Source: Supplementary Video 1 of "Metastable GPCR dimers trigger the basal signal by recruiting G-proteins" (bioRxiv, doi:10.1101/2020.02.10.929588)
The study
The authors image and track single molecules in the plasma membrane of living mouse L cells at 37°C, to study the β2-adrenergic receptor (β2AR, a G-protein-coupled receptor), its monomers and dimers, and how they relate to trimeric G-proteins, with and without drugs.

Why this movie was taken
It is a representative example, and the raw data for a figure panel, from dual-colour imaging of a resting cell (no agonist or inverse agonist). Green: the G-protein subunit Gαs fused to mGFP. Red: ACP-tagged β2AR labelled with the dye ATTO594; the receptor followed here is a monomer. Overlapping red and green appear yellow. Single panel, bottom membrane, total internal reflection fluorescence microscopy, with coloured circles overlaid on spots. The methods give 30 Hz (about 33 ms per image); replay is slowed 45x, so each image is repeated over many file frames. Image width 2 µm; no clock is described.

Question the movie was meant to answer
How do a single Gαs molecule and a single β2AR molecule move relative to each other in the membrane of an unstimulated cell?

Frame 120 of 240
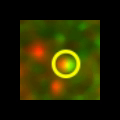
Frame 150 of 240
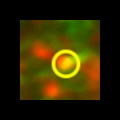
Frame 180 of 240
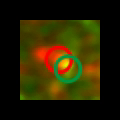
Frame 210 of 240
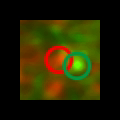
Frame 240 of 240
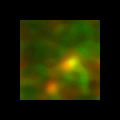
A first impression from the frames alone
Gαs and receptor signals overlap again one image after being 0.45 µm apart. Seen: at frame 210 Gαs is compact and separate from the receptor. In the last image, which has no circles, an elongated mixed spot appears with receptor and Gαs peaks about 0.1 µm apart. It is a new image, because the lower receptor and the surrounding Gαs signal differ from earlier images. Inference: the receptor may recapture the same G-protein, or find another, within about 33 ms. Repeated short contacts would raise total contact time far above what one event's lifetime suggests, and could be favoured by a shared membrane compartment. Identity is unconfirmed and the movie ends there.

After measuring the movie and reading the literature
Gαs returns beside receptor after one-image gap
In one movie of one pair, a G-protein spot and a receptor spot lie about 0.1 µm apart in the last image after being 0.3-0.5 µm apart one image before; the paper's own Fig. 3a already plots this, and chance diffusion can produce it.

The cause of this return cannot be tested here: the record stops at the image concerned, and it is 1 return of 1 pair in 1 movie. Longer tracks, many pairs and actin disruption would be needed and are not released.

What is seen is sound. The movie holds nine images of a resting L cell. A single Gαs and a single β2AR are 0.33-0.47 µm apart in image eight, depending on whether plotted tracks, peaks or masked fits are used, and 75-89 nm apart in image nine. Bright bystander receptors in images 1-6 carry almost no green, so this is not bleed-through, although the lower receptor does show weak green in images 7 and 9. The last image correlates partly with images 6 and 8, but Fig. 3a shows it as its own panel.

That figure also shows the result. Its eighth panel is this image, with both trajectories drawn to an 'End' close together and outside the colocalisation bracket. The authors thus followed them as the same two molecules. The text does not comment, and a one-image approach falls below their 66 ms cut.

Recapture is not needed to explain it. Molecules that have just parted are still near each other. With relative diffusion estimated without the return step (0.42 µm2/s, seven steps), free diffusion gives 7-16% for being within 220 nm in the next image and 1-3% for within 110 nm. A step of the same size brought the pair together before the marked event. Against this reading, full mixing in an assumed 0.5-0.7 µm disc predicts the return two to four times better than free diffusion from 0.33 µm, so a shared compartment stays open. Neither model involves binding.

A different Gαs is less likely. Bright green peaks are sparse, giving 2-5% by chance (15% with all weak peaks), and the first spot must also vanish. Still, 1 of 18 bystander receptor spots had a weak green neighbour, in this very image.

Supplementary Video 2 ends two images after separation and cannot show a return. The nearest paper beyond the source, on D2 receptors by the same laboratory, states that incidental approaches within 220 nm often occur.

A side point is that the movie's yellow circles cover images 4-6 and the figure's bracket covers images 5-7, while separations are under 220 nm throughout 4-7. The start and end of this example are uncertain by one image.

The observation is confirmed and already plotted; diffusive return is the best-supported reading, and recapture remains untested.

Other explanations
(1) Shared compartment or loose continued association, image 8 being an excursion: about 20%. For: under 220 nm in images 4-7 and 9, and the disc model predicts the return better. Against: a disc of 0.4 µm or less gives 4% or less for a separation above 330 nm, and size is unconstrained. (2) Renewed binding (recapture): about 8%. Proximity under 220 nm is not binding, and a single image is shorter than the paper's 66 ms cut. (3) A different Gαs arrives as the first disappears: about 10%. Chance of a bright green peak within 220 nm is 2-5% at 0.14-0.31 peaks per µm2, or 15% if all weak peaks are counted; 1 of 18 bystander receptor spots had a weak green neighbour, in this same image. (4) Display, bleed-through or blended frame: about 2%, given Fig. 3a.

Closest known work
Nearest: the source preprint 10.1101/2020.02.10.929588 (opened), which plots this same pair and image; what is left is only the remark that the last panel is again within 220 nm, which its text does not discuss. PMC5913388, D2 receptor dimers (opened, passages): same laboratory, same 220 nm rule, says incidental approaches within 220 nm 'will often occur' and gives 19 ms incidental lifetime; receptor-receptor, not G protein. PMC4981600, ErbB simulations (opened, passages): receptors cycle between monomer and dimer, overlapping domains raise interactions; theoretical. PMC11615292, PTH receptor collisions (opened, passages): dual-colour collisions, no same-pair return intervals in passages read. PMC4643199 (opened, one passage): short interactions hard to tell from chance. PMC6570657 (opened, passages): rhodopsin and transducin share transient clusters in discs; no pair re-encounters in passages read. A receptor-G-protein 'hot spots' study, recalled from memory, was searched for and not found in the open set.

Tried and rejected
Red bleed-through: not supported. Duplicate frame: rejected; blend unlikely because of Fig. 3a. Unrelated Gαs: less likely, not excluded. My first statement that the first reader's 0.45 µm was too high: withdrawn after the mask test (388-468 nm). My first return chance of 12-17%: widened to 7-16% after leaving out the return step and using the fitted gap. Free diffusion as clearly sufficient: weakened, since a shared disc fits better. Follow-up in Supplementary Video 2: not available. Scale: the figure's image bar suggests about 24 nm/px by my reading, but plotted trajectory distances run smaller than movie circle distances, so separations are uncertain by perhaps 20-30%.

